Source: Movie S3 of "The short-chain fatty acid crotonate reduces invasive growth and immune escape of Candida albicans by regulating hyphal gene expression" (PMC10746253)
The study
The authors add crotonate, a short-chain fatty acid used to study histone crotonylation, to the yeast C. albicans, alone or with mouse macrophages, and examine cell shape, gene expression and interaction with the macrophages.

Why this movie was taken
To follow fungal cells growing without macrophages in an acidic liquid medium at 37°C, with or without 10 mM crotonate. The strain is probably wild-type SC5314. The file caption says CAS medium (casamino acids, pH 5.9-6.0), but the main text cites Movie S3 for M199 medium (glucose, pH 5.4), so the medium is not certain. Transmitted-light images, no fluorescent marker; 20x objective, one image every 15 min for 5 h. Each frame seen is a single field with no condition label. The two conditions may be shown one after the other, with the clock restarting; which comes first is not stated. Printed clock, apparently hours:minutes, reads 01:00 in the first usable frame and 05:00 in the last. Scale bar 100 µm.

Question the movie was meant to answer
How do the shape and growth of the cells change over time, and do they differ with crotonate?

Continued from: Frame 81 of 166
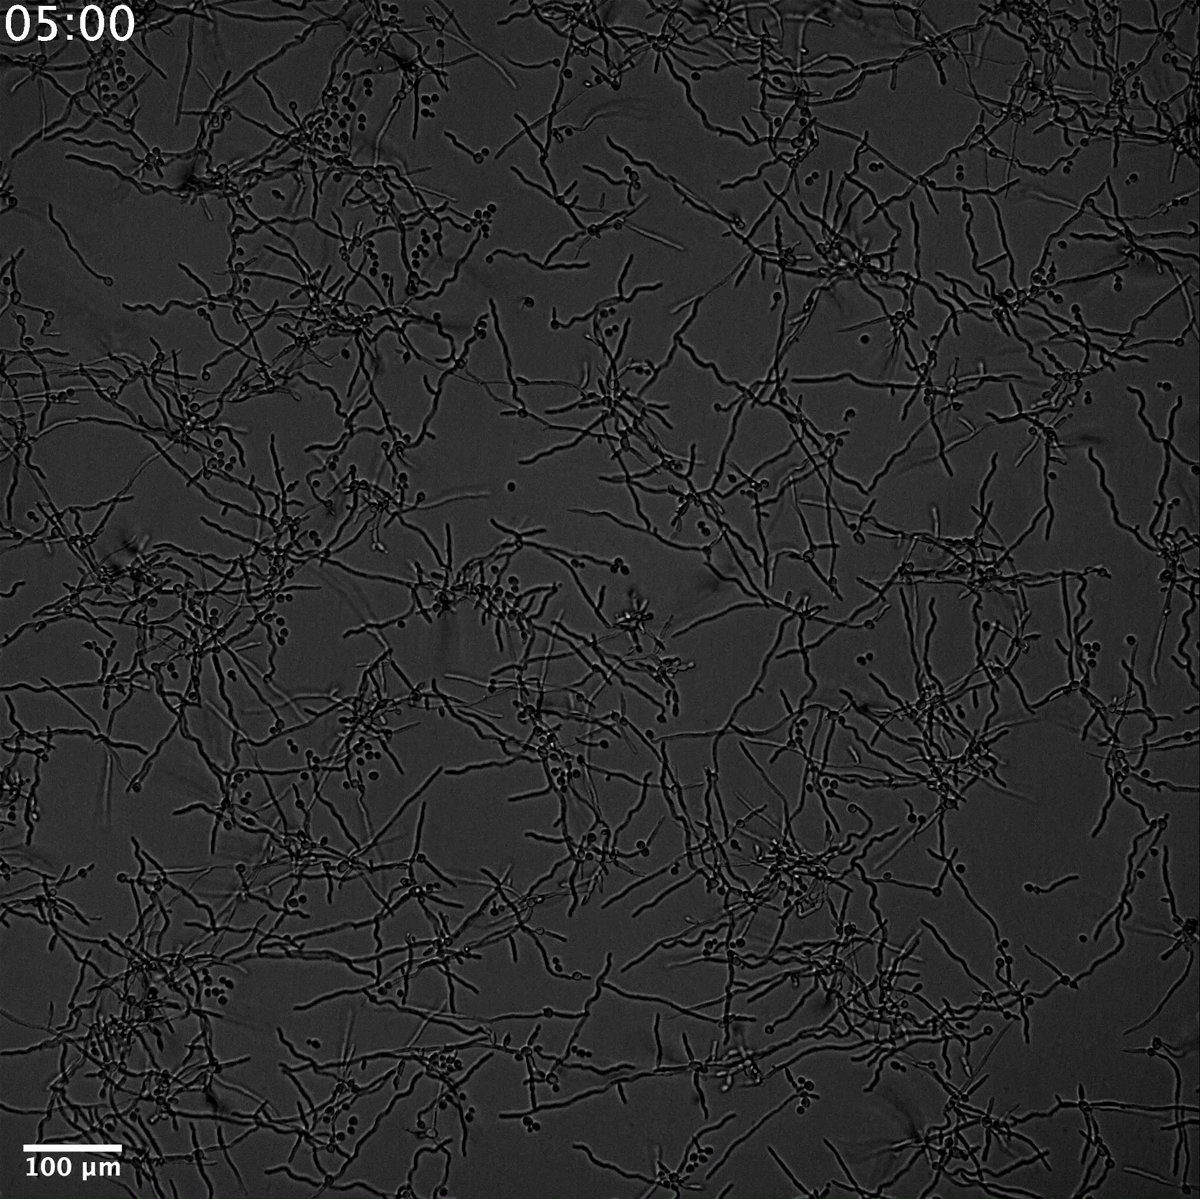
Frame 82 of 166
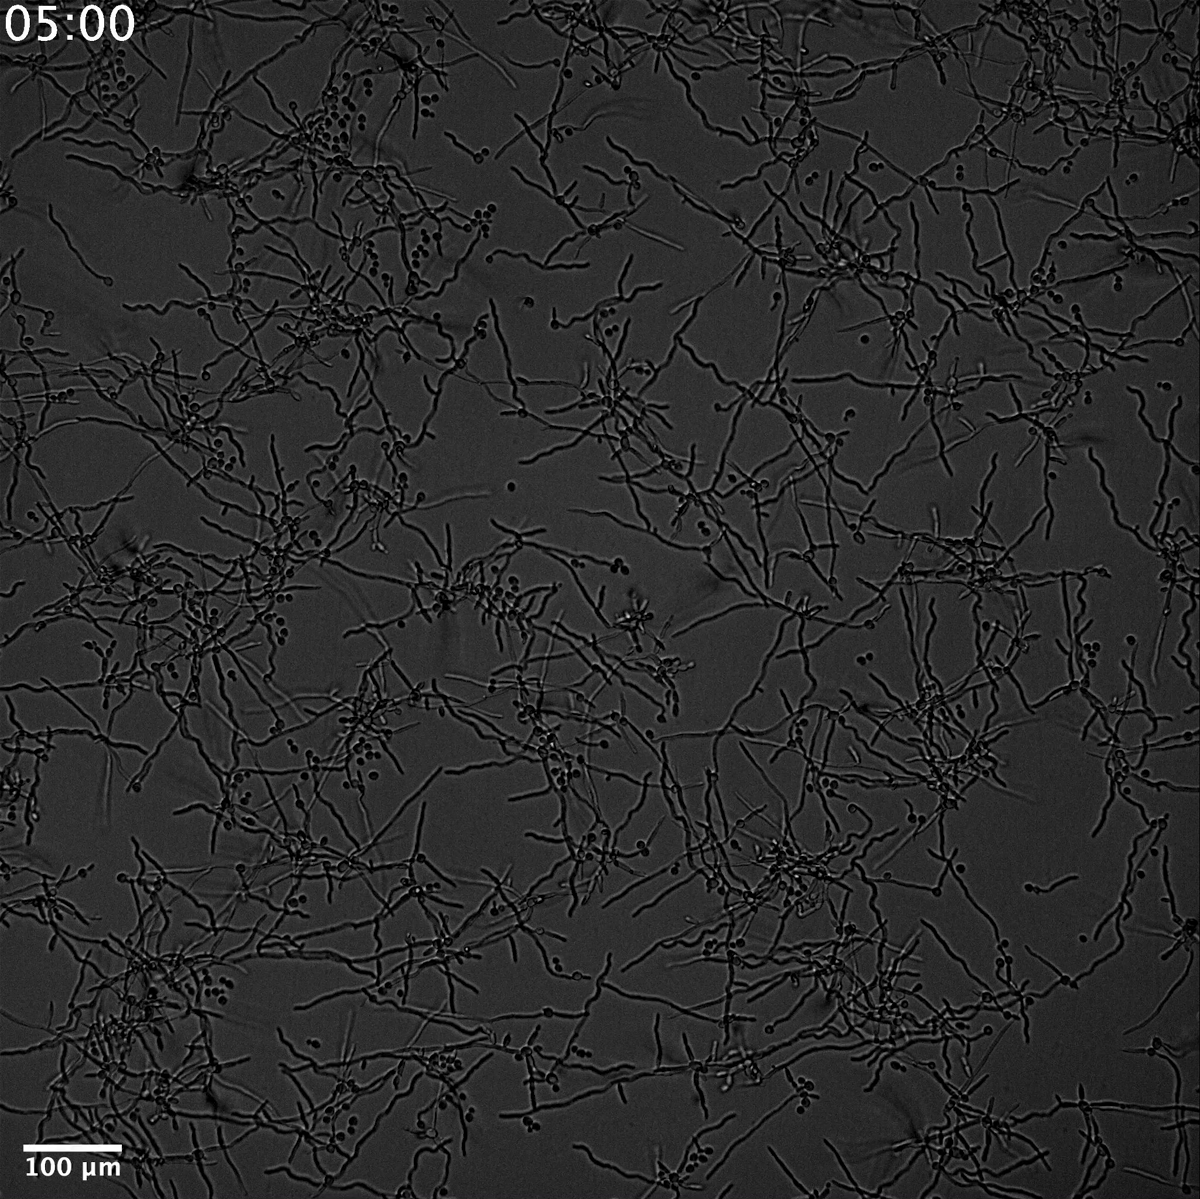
The fungus has not visibly changed, and the clock still reads 05:00, so this is the same moment held for another frame rather than a pause in growth. At the earlier rate, a real 15-minute step would have added roughly 8–11 µm to each active apex. Instead, every isolated tip, round yeast cell and filament crossing I can follow keeps its place, including loose cells that would be expected to drift.

The held view does show how mixed the endpoint is. Long, narrow hyphae dominate, round yeast cells persist among them, and one cluster includes a short chain of oval cells with pinched junctions. That chain is probably budding or pseudohyphal growth, so not every elongated form here need be a true hypha, and a few pinched cells can form in this medium without crotonate.

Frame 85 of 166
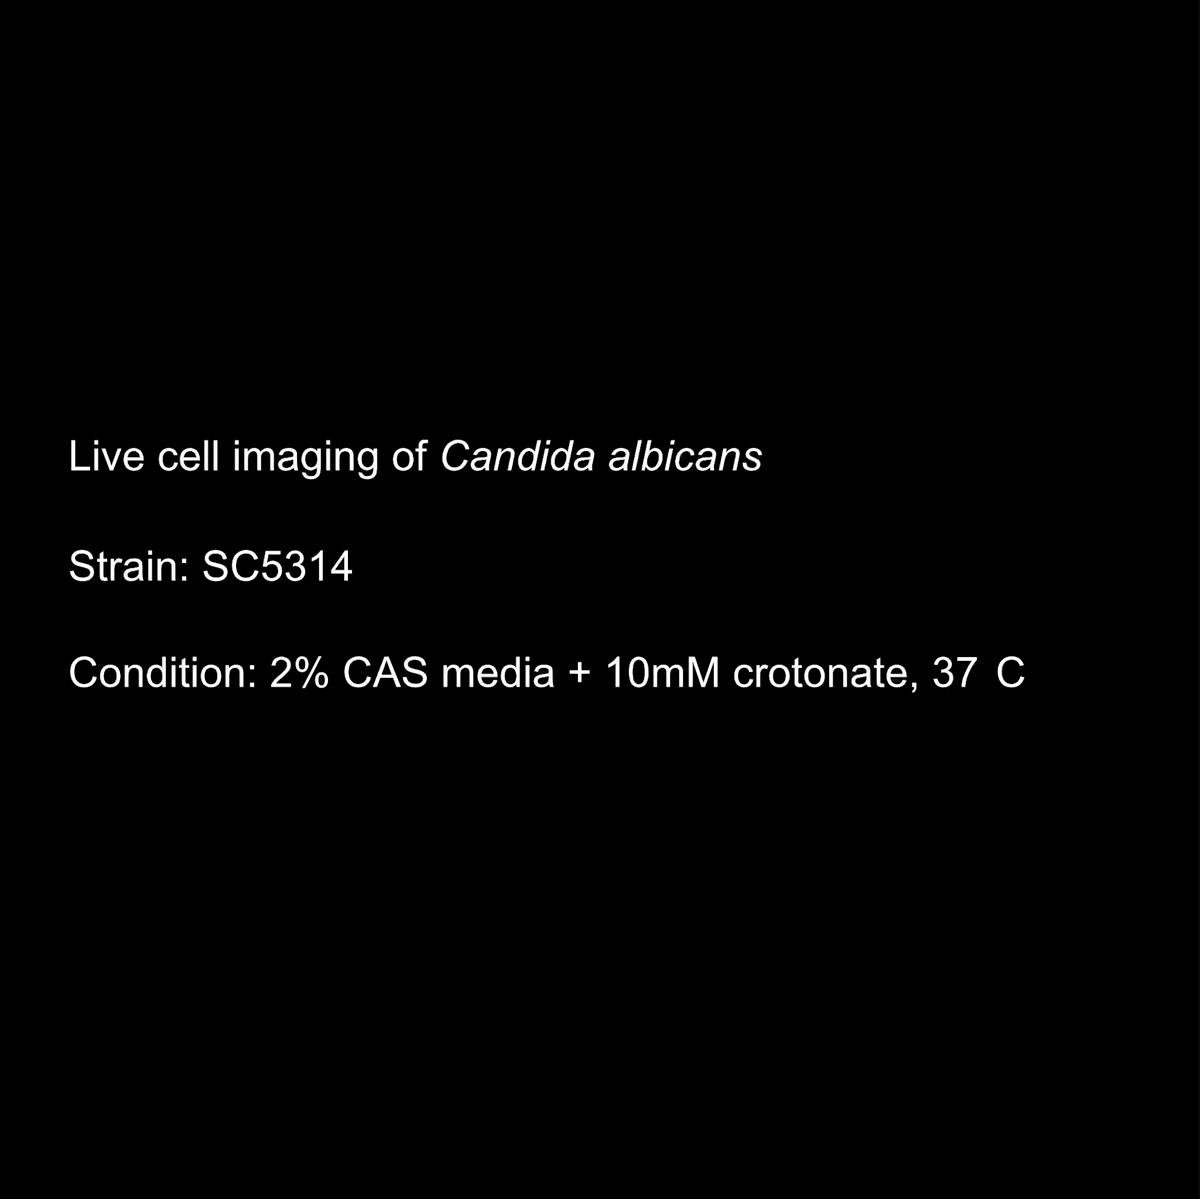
No fungal growth can be followed here, but the title card sets up the comparison. The cells are again SC5314 in 2% CAS at 37°C, and the run about to start contains 10 mM crotonate, so the hyphal network just seen is its crotonate-free control. These cells filament well without crotonate, so the test is whether crotonate restrains, delays or reshapes that response.

Casamino acids help explain the strong baseline. In other work, mitochondrial catabolism of amino acids such as proline and arginine activates Ras1–cAMP–PKA signalling (PMC6386415), and cells using amino acids as carbon release ammonia, which raises the medium's pH and induces hyphae (PMC3953444). Tubes were present by 01:00, so warmth and amino acid metabolism probably started the switch, with alkalinisation perhaps sustaining it later. With a pKa near 4.7, only about 5–6% of the crotonate should be protonated at pH 5.9–6.0, but that form could enter cells by diffusion. The benchmark is steady extension, 0.5–0.75 µm/min in most isolated control tubes.

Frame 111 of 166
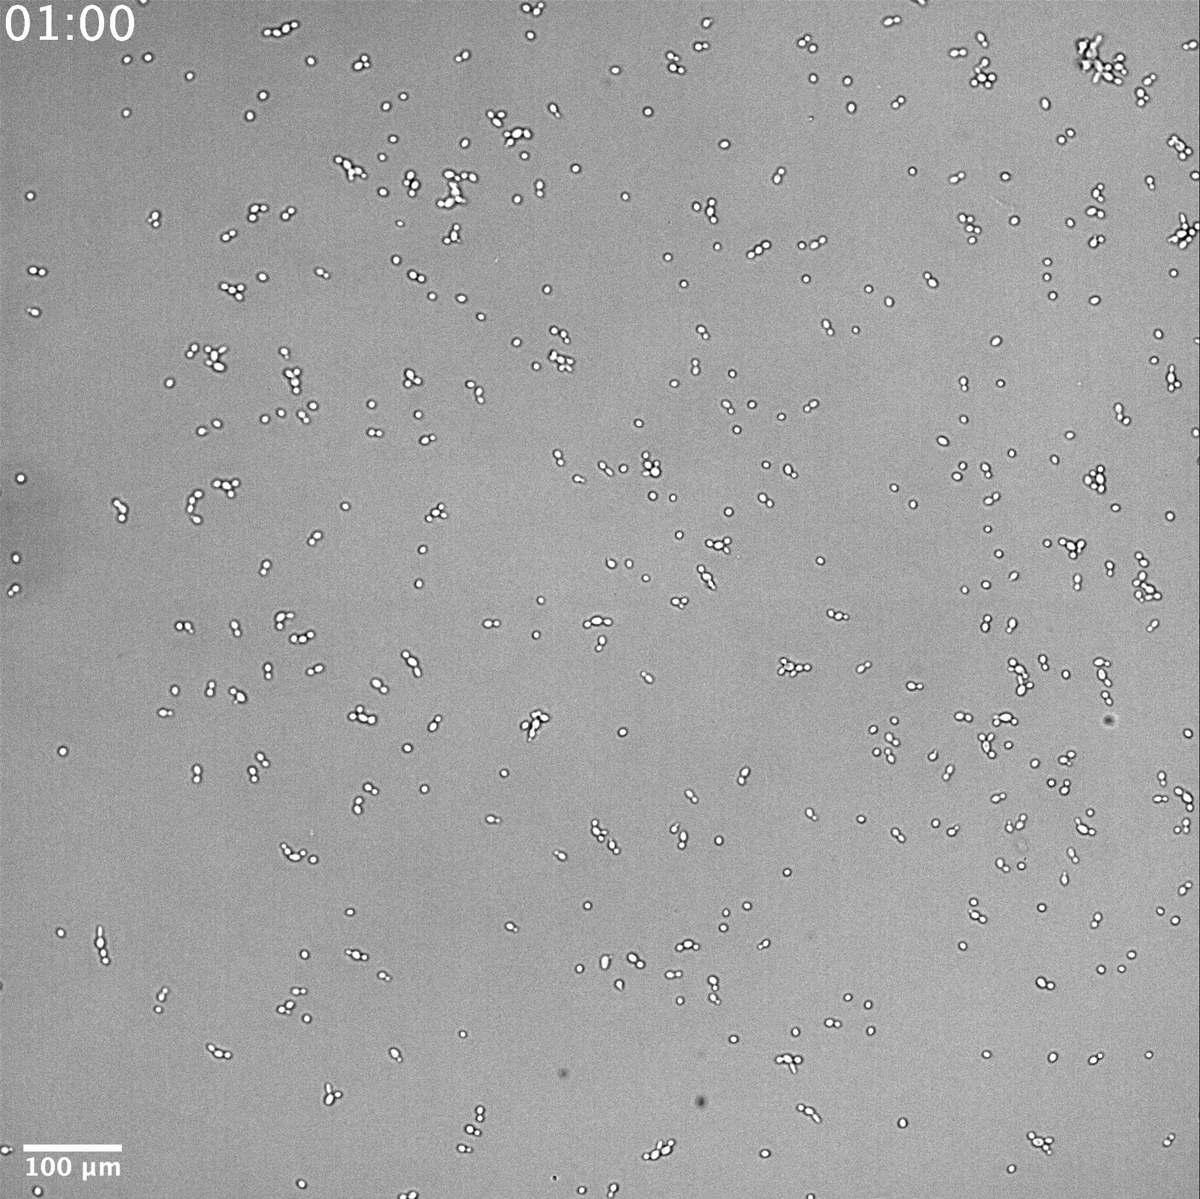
The crotonate-treated fungus is mostly in the yeast form. At 01:00, when a sizeable minority of the control cells already had germ tubes up to about 20 µm, these cells are mostly single ovals, mother–bud pairs and small groups of rounded cells. Buds, some of them two or three to a mother, suggest that polarity is still established but secretion spreads over the bud instead of staying at one tip. A few cells are stubby or elongated, notably in the large cluster, and one settled mother already carries a short tube, so filament initiation is not fully blocked.

This favours restraint or delay of hyphal induction, though one field at one time cannot separate the two, nor rule out different starting cells. Ongoing division is not yet shown. Protonated crotonate probably enters and acidifies the cytosol, which could dampen Ras1–cAMP–PKA signalling; altered metabolism or histone crotonylation affecting hyphal genes is also possible. In other work, acetic, propionic and butyric acids reduce germ tube formation only partly through acidity (PMC6586901). Whether tubes appear later is the next test.

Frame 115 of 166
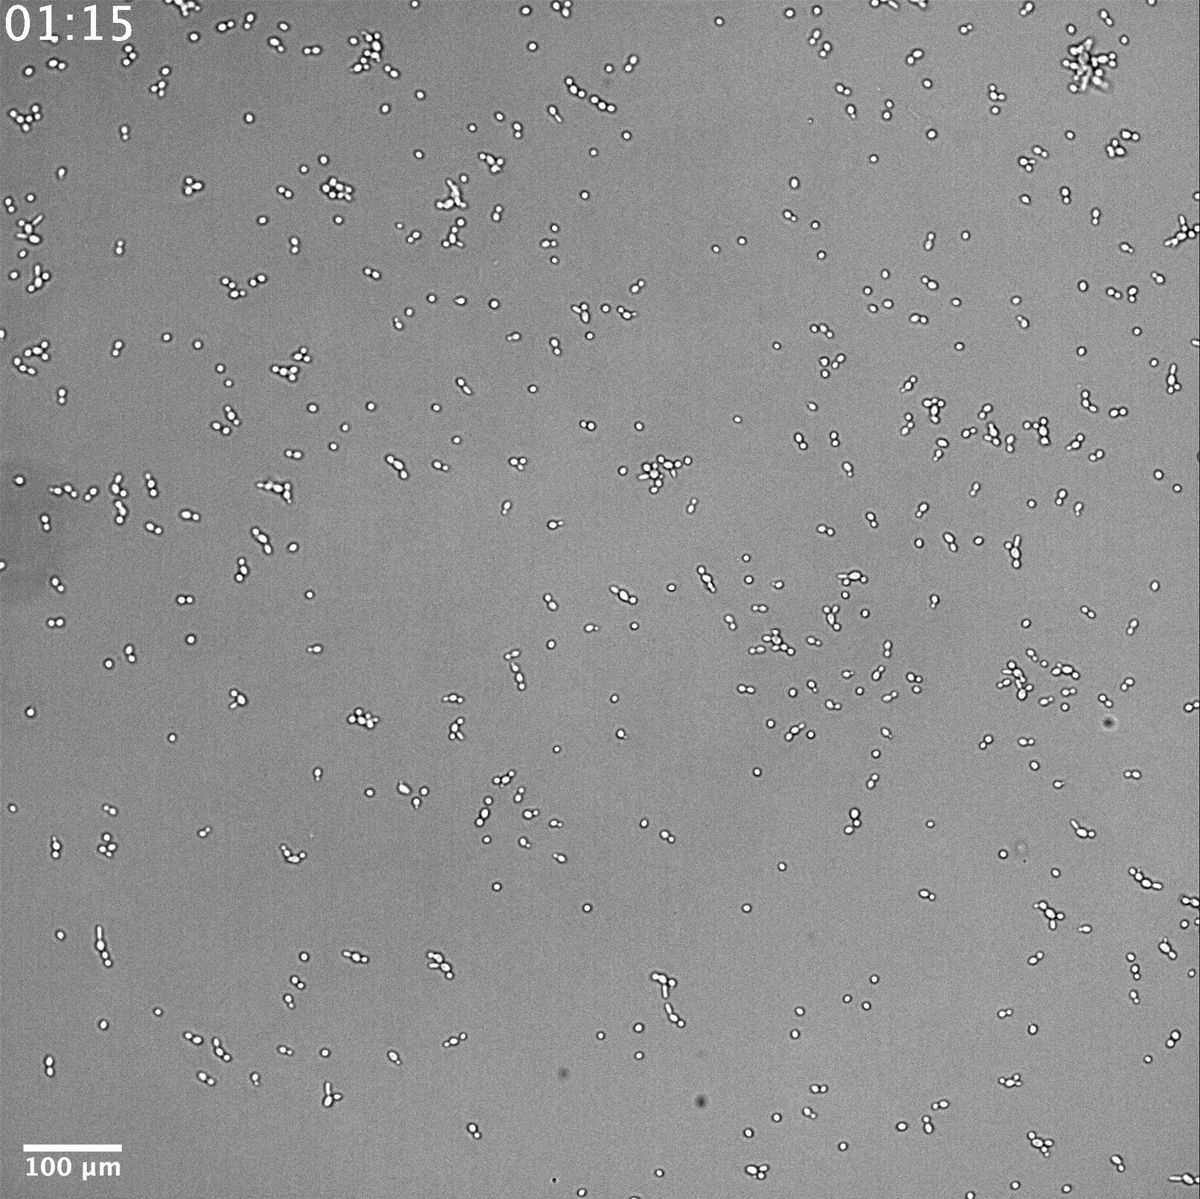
Crotonate has not fully blocked polarised growth: a few treated cells are now extending short tubes, while most stay as ovals or budded yeast. The best evidence comes from groups that hold their place. Projections on a fixed multicell cluster have become slightly longer and more finger-like, by at most about 5 µm in 15 minutes, against roughly 5–10 µm for isolated control tubes over the same clock interval. A settled, tubed mother nearby barely lengthens.

This looks more like weakened or delayed hyphal induction than loss of polarity. Some cells probably reach the signalling threshold for persistent apical secretion while others keep directing growth into rounded buds, but the pathway affected is not visible. Most loose cells have shifted position, so additional short-tubed cells may be arrivals and cell counts cannot show division. If this is only delay, these tubes should later reach control-like speed.

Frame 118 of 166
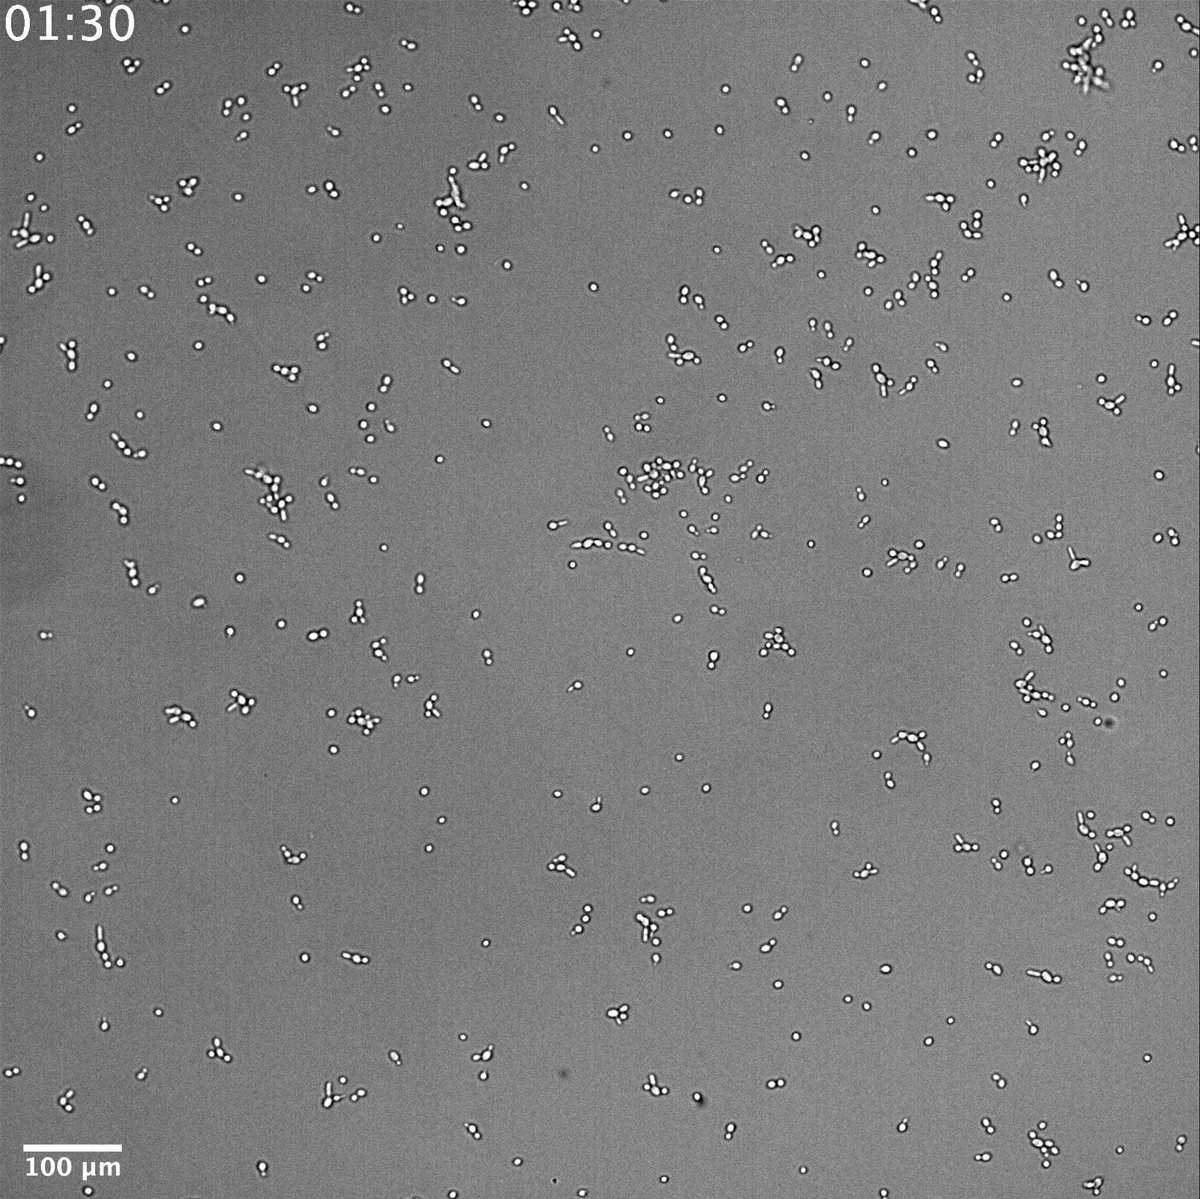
The crotonate-treated fungus is still extending its few tubes slowly, and they show no sign yet of catching up. Settled cells and clusters that hold their place add at most about 2–5 µm to their projections in 15 minutes, and some tubed mothers barely change. The control added about 5–10 µm per 15 minutes over the same half hour. Its longest tubes had reached about 40 µm by 01:30, whereas the clearest single tubes here are roughly 20 µm.

The slow tips suggest that crotonate limits apical growth as well as hyphal initiation. Weak-acid stress or reduced energy supply could slow wall and membrane delivery, while weaker hyphal signalling would let more secretion go into rounded buds. One anchored group now appears to have more or larger buds, consistent with continued budding. The suddenly larger clusters are mainly drifting cells gathering, so they do not measure division.

